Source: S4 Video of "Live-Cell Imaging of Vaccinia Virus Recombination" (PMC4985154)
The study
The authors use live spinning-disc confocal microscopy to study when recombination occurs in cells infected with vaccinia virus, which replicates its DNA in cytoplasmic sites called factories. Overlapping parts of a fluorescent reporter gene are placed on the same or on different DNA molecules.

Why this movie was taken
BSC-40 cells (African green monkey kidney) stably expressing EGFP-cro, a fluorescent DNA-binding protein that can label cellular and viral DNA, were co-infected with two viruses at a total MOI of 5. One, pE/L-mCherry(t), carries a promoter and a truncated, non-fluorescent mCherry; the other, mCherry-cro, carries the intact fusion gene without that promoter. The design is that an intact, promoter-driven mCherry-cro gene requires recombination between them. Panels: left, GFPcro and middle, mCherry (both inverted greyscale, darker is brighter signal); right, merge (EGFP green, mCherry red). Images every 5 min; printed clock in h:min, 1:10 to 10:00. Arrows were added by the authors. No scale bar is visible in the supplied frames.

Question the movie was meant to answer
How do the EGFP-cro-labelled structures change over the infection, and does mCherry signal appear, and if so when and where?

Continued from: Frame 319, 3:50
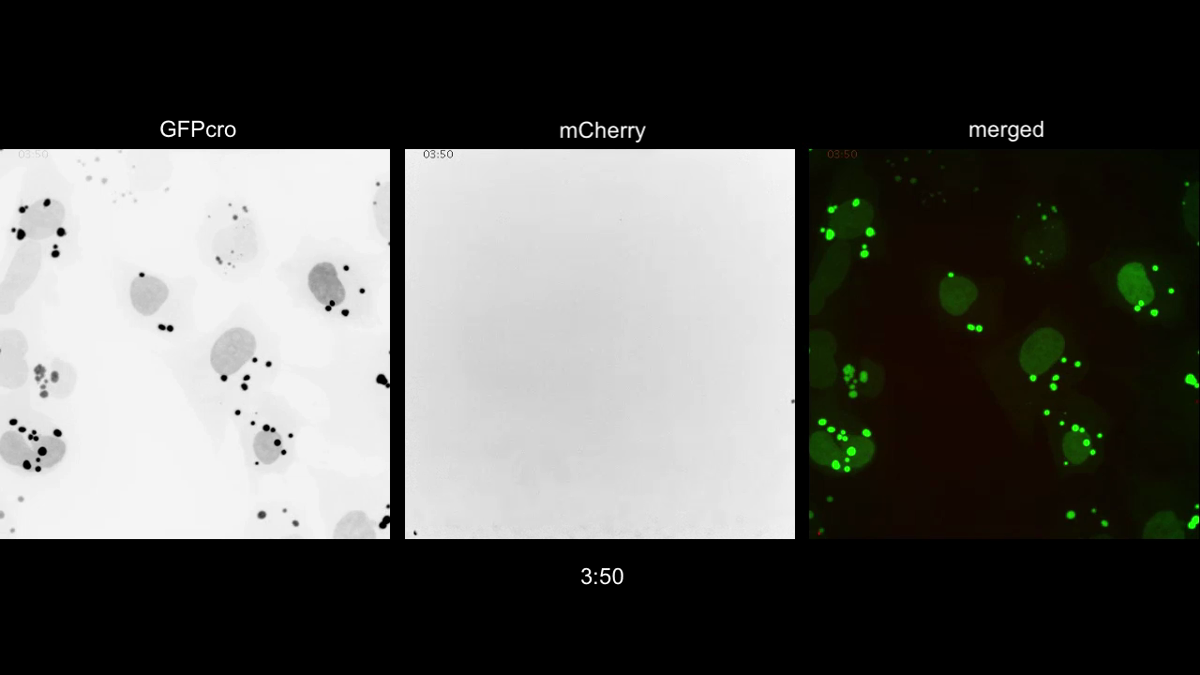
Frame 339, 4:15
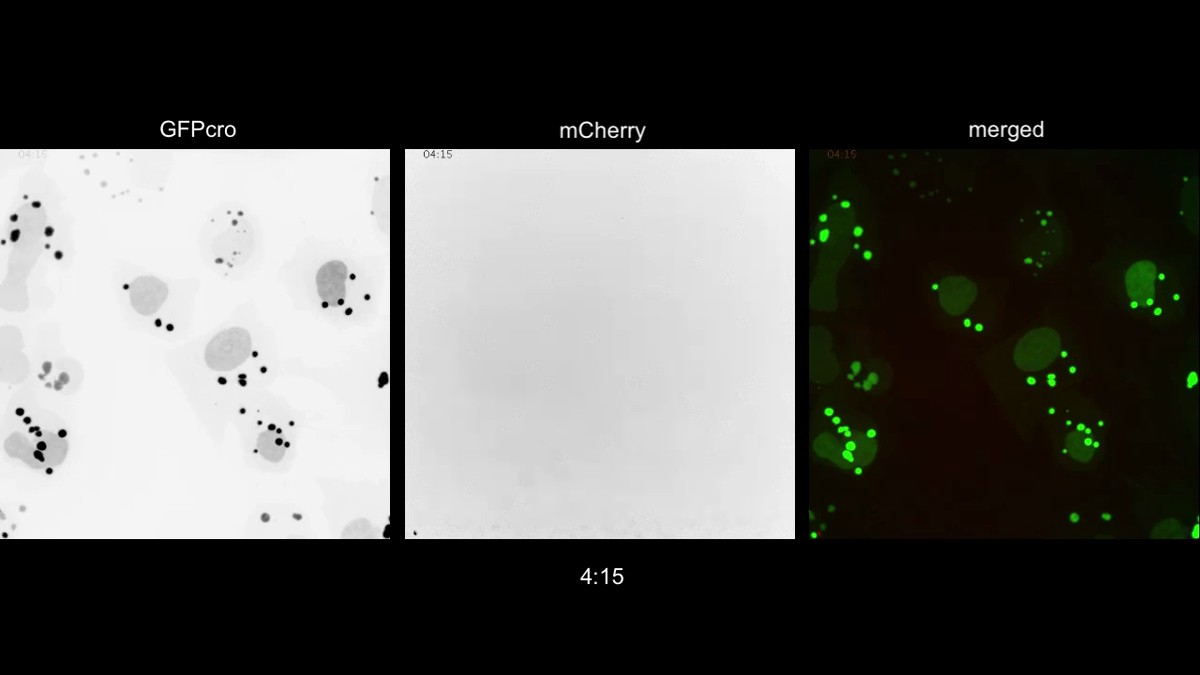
Viral factories keep moving and touching; most contacts come apart, but a few slowly become single bodies. In the upper-left central cell, the two small bodies that met at 3:15 still show a notch at 3:55, then form one smooth oval by 4:10-4:15, a good case for slow fusion over nearly an hour. The gap now opening beside it separates a third factory, which had only been touching. In the brightest cell, the two EGFP-cro bodies resting against the nucleus part by about 4:05. One then drifts beside the larger outer body and separates again by 4:15. That outer body stays single, strengthening the earlier fusion reading. Below the oblong nucleus, two bodies remain stacked without blending. A boundary such as ER wrapping could explain this resistance, but no membrane is labelled here.

Near the bottom, a small factory meets its larger neighbour by 4:00, and only one, sometimes elongated, body is distinguishable from 4:05. Fusion is plausible, though overlap or focal loss remains possible.

At the left, a neighbour's long, pale nucleus slides up against the uppermost nucleus by about 4:10, so two cells now overlap there.

No factory makes detectable mCherry. The unmatched edge speck is gone, leaving recombinant expression undetected.

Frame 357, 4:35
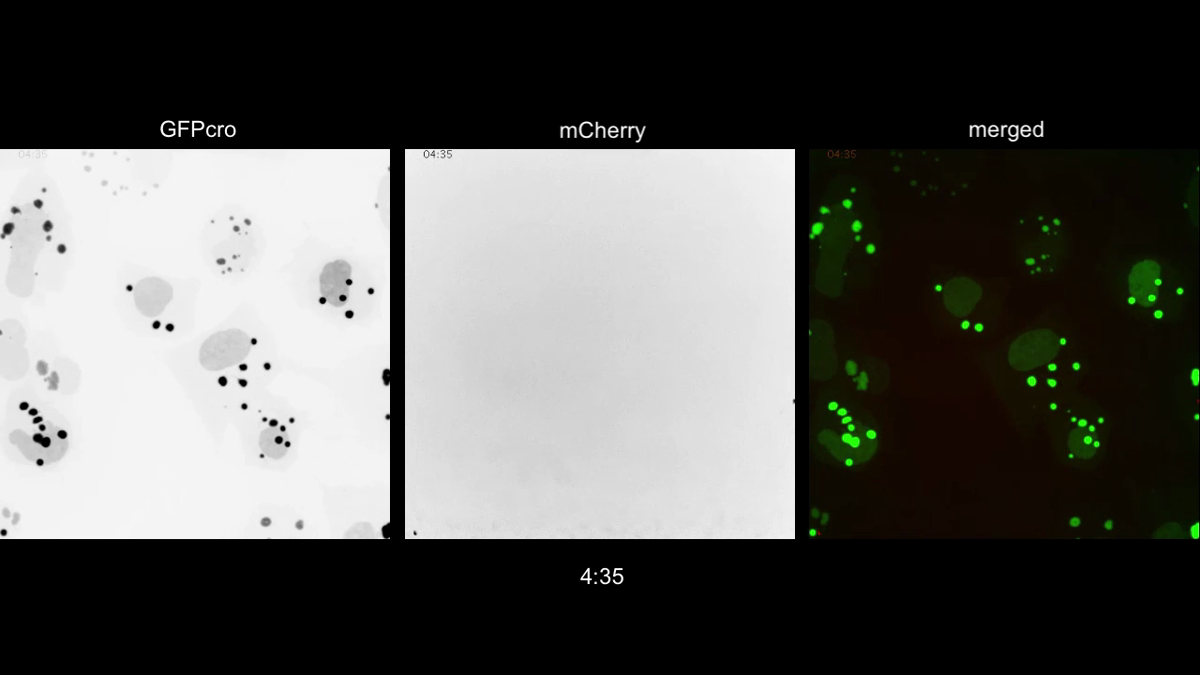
Viral factories continue to exchange partners, and only some contacts look like mergers. Over the lower-left nucleus, a round factory and an elongated neighbour press together by 4:25 and swing around each other, yet a notch still divides them at 4:35. They are docked, and their DNA has not clearly mixed. In the chain above, a doublet smooths into one oval body from about 4:20, a better candidate for fusion, though tight packing could hide a boundary.

Other contacts fail. The stacked pair below the oblong nucleus has parted by 4:20 and keeps its gap, so those factories never joined. The five bodies around the brightest nucleus rearrange without merging.

In the low-reporter cell above the chain, several irregular, dim bodies consolidate into fewer lobed masses, probably by coalescence, although small pieces may have left focus.

No factory shows convincing mCherry. A new edge speck at 4:35 matches no EGFP-cro body, and a stationary corner speck lies near one without clear overlap.

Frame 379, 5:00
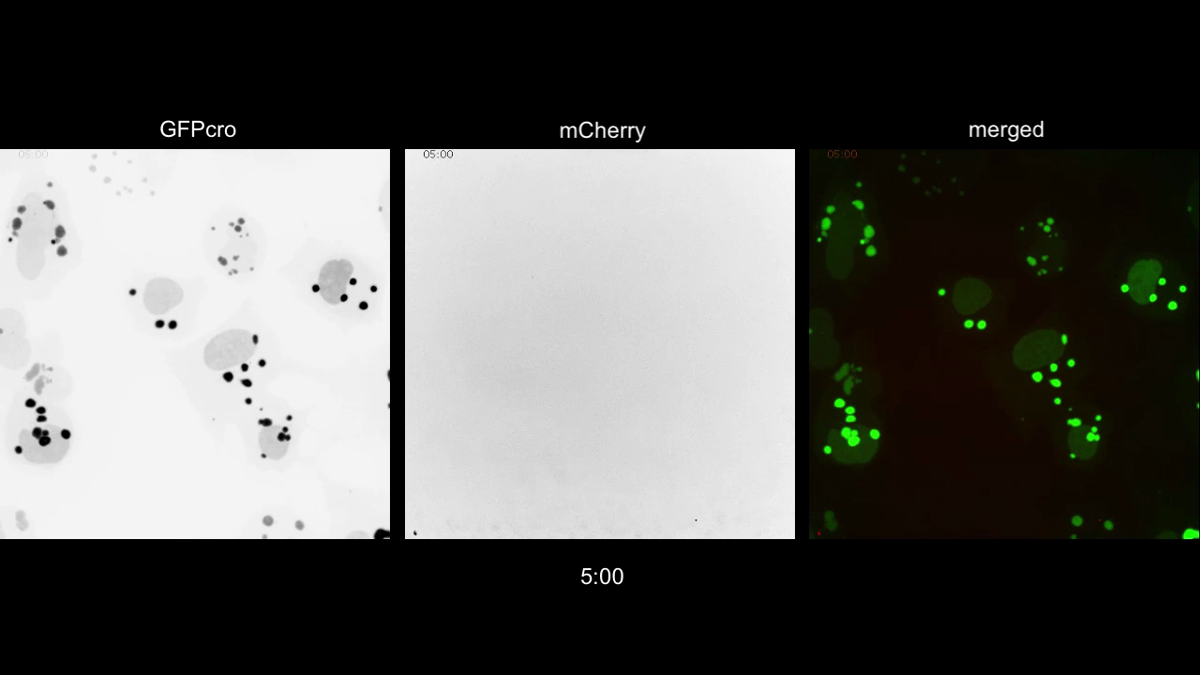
Viral factories here keep their own identity even when packed together. Over the lower-left nucleus, the docked pair opens up by about 4:50 as a smaller body from the chain moves in beside it. All three press close again at 5:00 but remain distinguishable, so the earlier contact was docking. Beside the oblong nucleus, one factory is drawn out along the nuclear margin, showing that these bodies are deformable.

In the low-reporter cell, the lobed masses loosen and shed small pieces by 4:55-5:00, so my earlier coalescence reading was too firm. The uppermost left cell's large factories become paler and more textured, perhaps as their DNA spreads out, though focus could contribute. A small, dense body strengthens beside the overlapping second nucleus by 4:45 and travels toward two of them, probably by cytoskeletal transport. Its later start suggests that it is a younger factory of the neighbouring cell, lying above or below its host's pale ones.

No factory makes detectable mCherry. The corner speck stays put after its neighbouring EGFP-cro body leaves view, favouring debris. A new speck at 5:00 lies near, but not clearly on, a pale factory.

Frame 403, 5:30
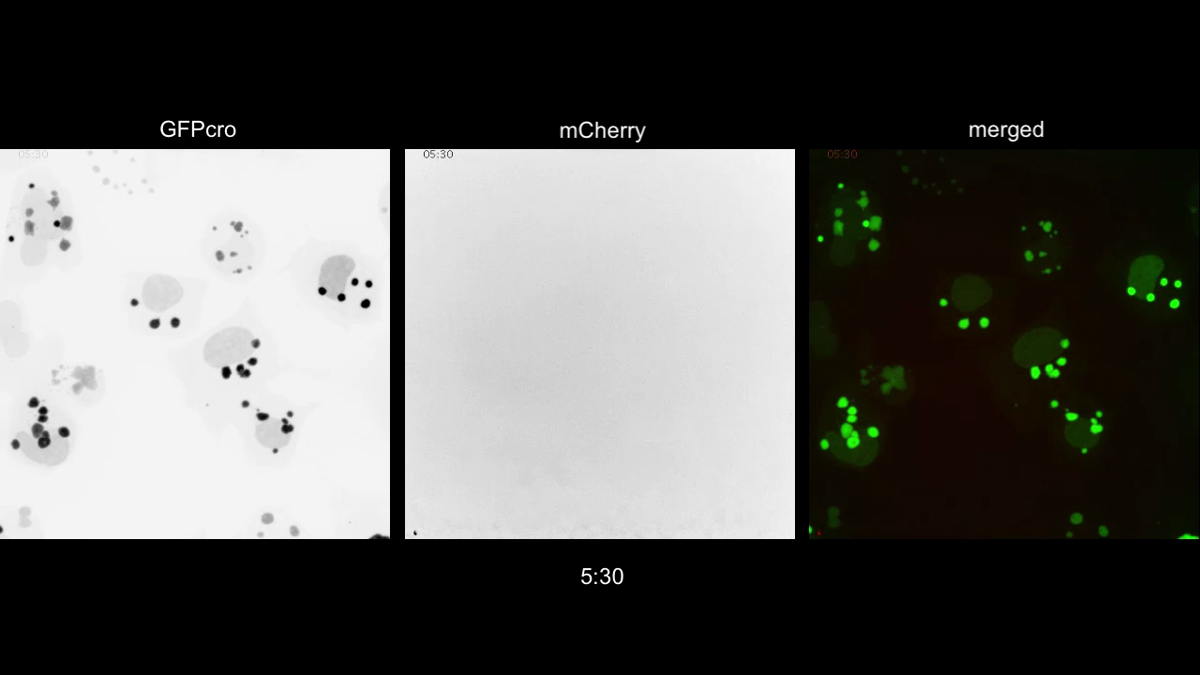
Several factories are now loosening, probably moving toward a later stage in which viral DNA is less compact. Over the lower-left nucleus and in the upper-left central cell, EGFP-cro bodies turn from solid to paler and mottled from about 5:15, and they cover more area as they pale. In other work, ER wrapping breaks down and factories become irregular as virions assemble [PMC6964908]. Bleaching or focus could contribute, but would not enlarge them, and the brightest cell's factories stay dense.

The small dense body beside the uppermost left nuclei reaches a large pale factory by about 5:15 and stays against it through 5:30, still distinct. If it belongs to the overlapping neighbour, the two sit in different cells and could not mix. Below the oblong nucleus, factories converge into a tight cluster, while the one stretched along the nuclear margin rounds up, confirming that they deform reversibly.

The low-reporter cell's viral DNA abruptly shifts away from the left edge between 5:15 and 5:20, then broadens into one lobed mass with fragments left behind, so the whole cell probably moved.

No factory makes mCherry. The 5:00 speck vanishes by 5:05, and the corner speck stays fixed while a factory passes nearby, supporting debris.

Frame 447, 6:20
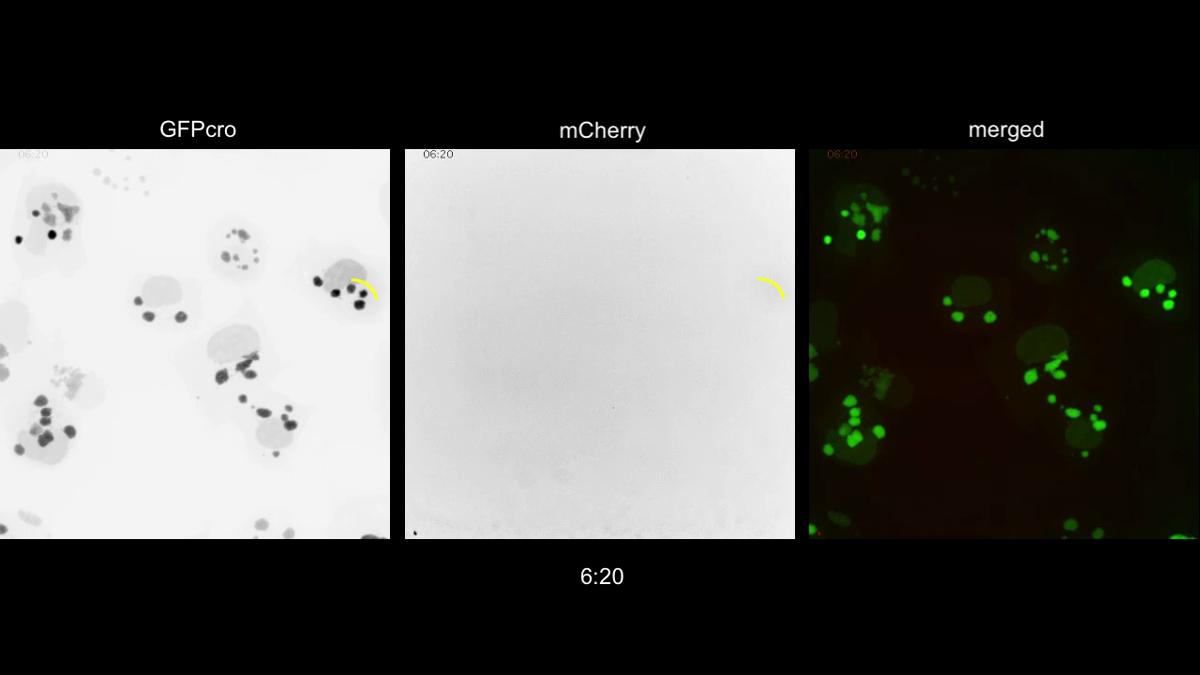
The first recombinant mCherry-cro is probably appearing. Between about 6:05 and 6:20 a very faint mCherry signal rises over two pale, still separate factories in the uppermost left cell, and over a pale EGFP-cro body at the lower-left edge. The dense bodies nearby show none despite brighter EGFP-cro, so bleed-through is unlikely. One labelled factory became branched when two pieces joined at about 6:05. That is too recent to explain a protein that must still be transcribed, translated and matured, so recombination probably came earlier. Two separate factories lighting up together suggests either that both hold recombinant genomes or that product spreads between them.

Most factories keep loosening, growing paler, larger and less round from about 5:55. In the low-reporter cell the lobed mass breaks into a granular scatter, which fits factory breakdown during virion assembly known from other work. The small dense body leaves the pale factory by about 5:45 and stays compact, as expected if it lies in the overlapping neighbour. The upper-left central cell's two factories drift farther apart, while those below the oblong nucleus flatten and press along its margin.

The brightest cell's five bodies stay separate but begin to pale. An annotation is being drawn beside them at 6:20, without detectable mCherry there.

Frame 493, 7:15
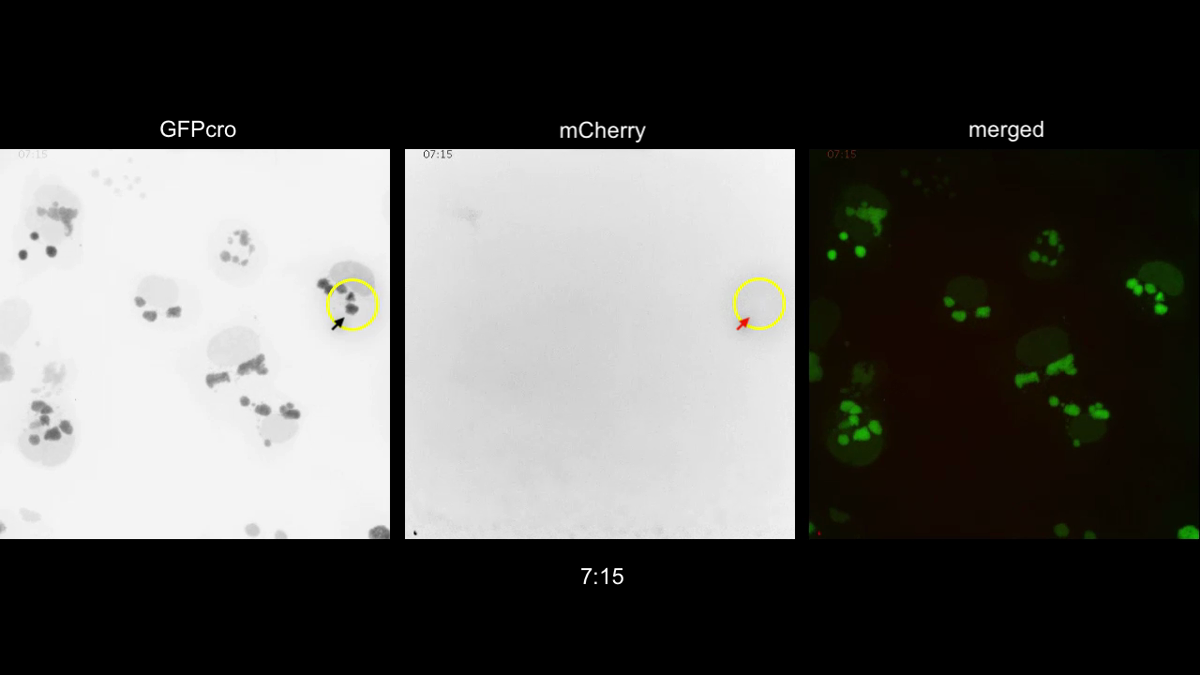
Recombinant mCherry-cro is probably now accumulating in several cells. In the uppermost left cell the signal strengthens on two separate pale factories by 6:30 and appears on a third by 6:40-6:45. These pieces join into one irregular mass only at about 7:00-7:15, so expression preceded this coalescence, which cannot have caused it. Fainter mCherry rises over the low-reporter cell's granular DNA from about 6:30-6:45, and by 7:00 over factories at the left and lower edges. Expression is therefore staggered between cells, as replication was.

The dense EGFP-cro bodies beside the second upper-left nucleus stay unlabelled. A faint mCherry haze grows over the first nucleus but hardly over the second. This suggests that free product reaches host chromatin in its own cell, and that the dense bodies belong to an overlapping neighbour that makes no detectable recombinant protein.

Below the oblong nucleus, two factories blend into one lobed body by 7:05-7:15, while a third stays separate; neither carries mCherry. The brightest cell's factories press together, but the arrowed one lacks clear mCherry, although the annotation's glow limits what can be seen there. General paling continues, with bleaching possible.

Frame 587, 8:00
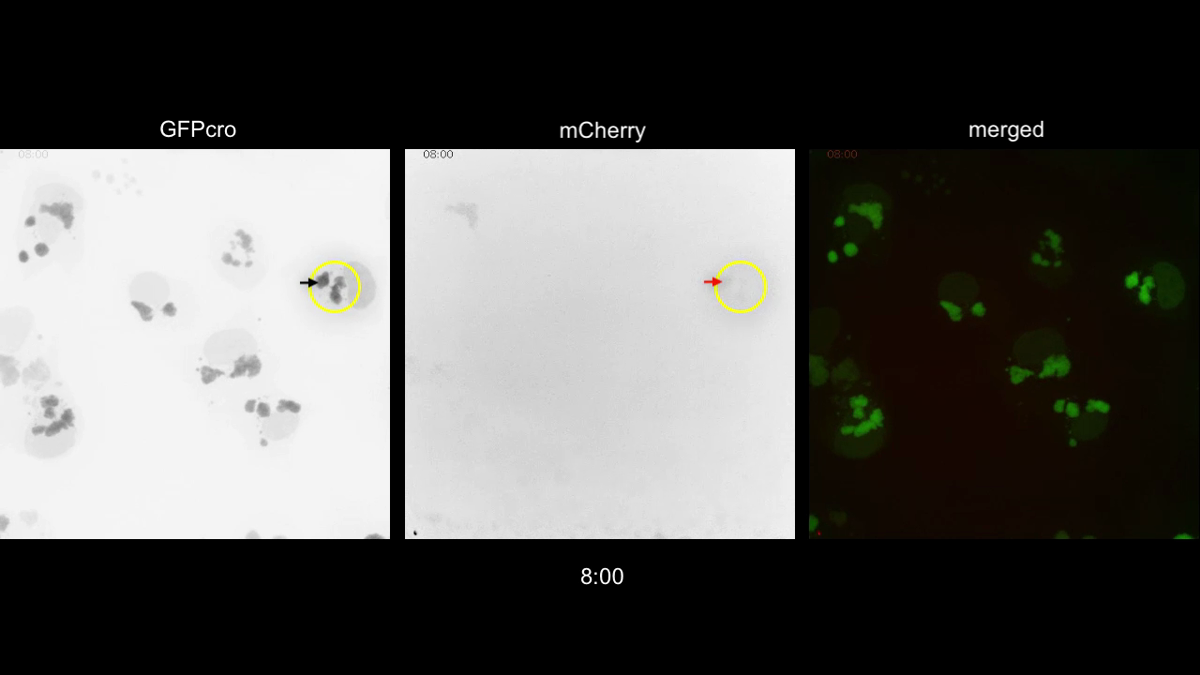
Recombinant mCherry-cro is still accumulating and is now probably present in most of the positive cells to be seen so far. In the uppermost left cell its signal grows by more than half between 7:20 and 8:00 and repeats the outline of the irregular EGFP-cro mass. The haze over that cell's nucleus grows too, while the dense factories and the second nucleus stay unlabelled, which again places them in a separate cell. The low-reporter cell and the factories at the left and lower edges strengthen, and a trace of mCherry emerges over the lower-left cell's packed factories.

The brightest cell probably joins between about 7:35 and 7:55. Its two outer factories merge into one body by 7:40-7:45, and mCherry is detectable on that body and on the column beside it, above the annotation's glow. The authors' arrow points to this outer factory at 8:00. Both labelled sites are distinct, so either each holds recombinant genomes or product moves between them. The merger and the signal are too close in time for one simply to cause the other.

Elsewhere factories coalesce without mCherry. In the upper-left central cell, two rounded bodies touch by 7:25, share a curved outline by 7:40 and form one wedge by 8:00. Beneath the oblong nucleus, the two masses grow ragged but remain separate.

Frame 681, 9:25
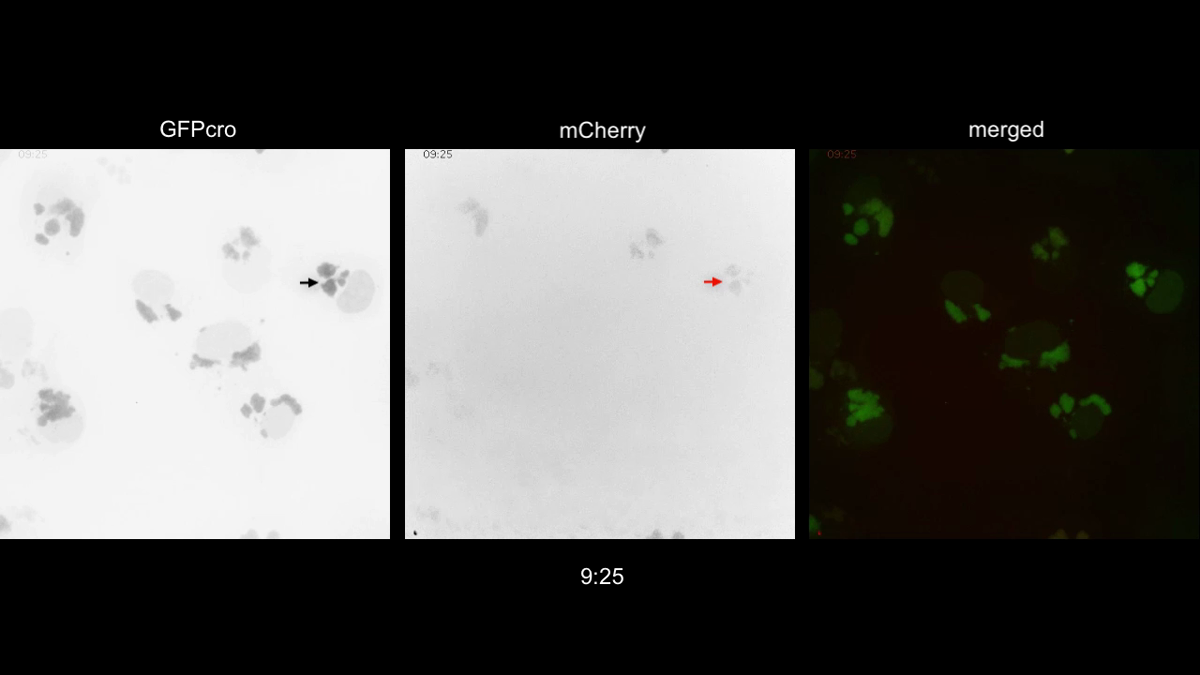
Recombinant mCherry-cro now accumulates in most of the positive cells, each on its own schedule. In the late-starting dim central cell, a trace at 8:00-8:20 becomes clear by about 8:40, and by 9:05-9:25 it matches the irregular EGFP-cro masses. In the brightest cell the signal on the outer factory and the column keeps strengthening, and by 9:25 all its main factories carry mCherry. The two factories at the lower edge become the strongest in view, both labelled although they stay apart. Either several factories hold recombinant genomes, or protein from one is binding DNA in the others.

The brightest cell's factories open out by 9:05-9:25 into two large bodies and a small pair beside the nucleus. The merged outer body stays single, supporting its fusion; the small pieces had only been packed against the column.

The lower-left cell's factories pack into one lobed mass by 9:05, and weak but steadily rising mCherry follows its outline. In the uppermost left group, the dense factories near the positive mass remain unlabelled, as expected if they lie in another cell. The fused bodies in the upper-left central cell and below the oblong nucleus also stay negative. Merging is therefore not sufficient for visible product by this time; partners may carry the same parental genome, or recombined too late.

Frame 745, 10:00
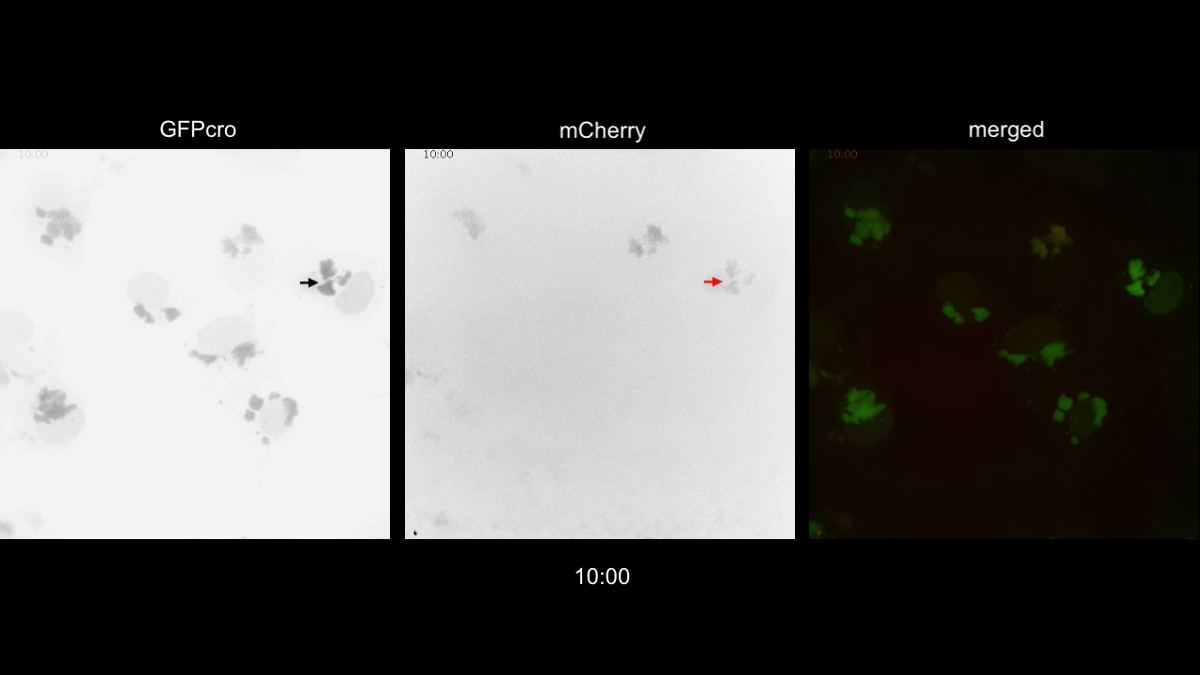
Recombinant mCherry-cro keeps accumulating in the dim central cell, whose irregular viral DNA masses roughly double their signal from 9:20 to 10:00 and carry the strongest mCherry at the end, although this cell began both replication and expression late. The early/late promoter should keep driving the repaired gene, and little EGFP-cro here may leave more DNA sites free.

In the uppermost left cell, expression began earlier but has roughly levelled off. The dense factories crowd against the positive mass by 9:50-10:00 yet stay distinguishable and show no clear mCherry. They probably belong to the overlapping neighbour, so cell membranes would keep product and genomes apart. The brightest cell keeps mCherry on several factories, supporting real expression there, and the packed lower-left mass remains weakly positive.

In the lower-right cell, the long curved factory slides along the nuclear margin. This cell and the two with the upper-left central and oblong nuclei show no mCherry above background to the end, although their factories are as large and, in the last two, partly fused. Visible recombinant expression thus appears hours after replication and in only some cells; the recombination itself could be much earlier, or undetected elsewhere.

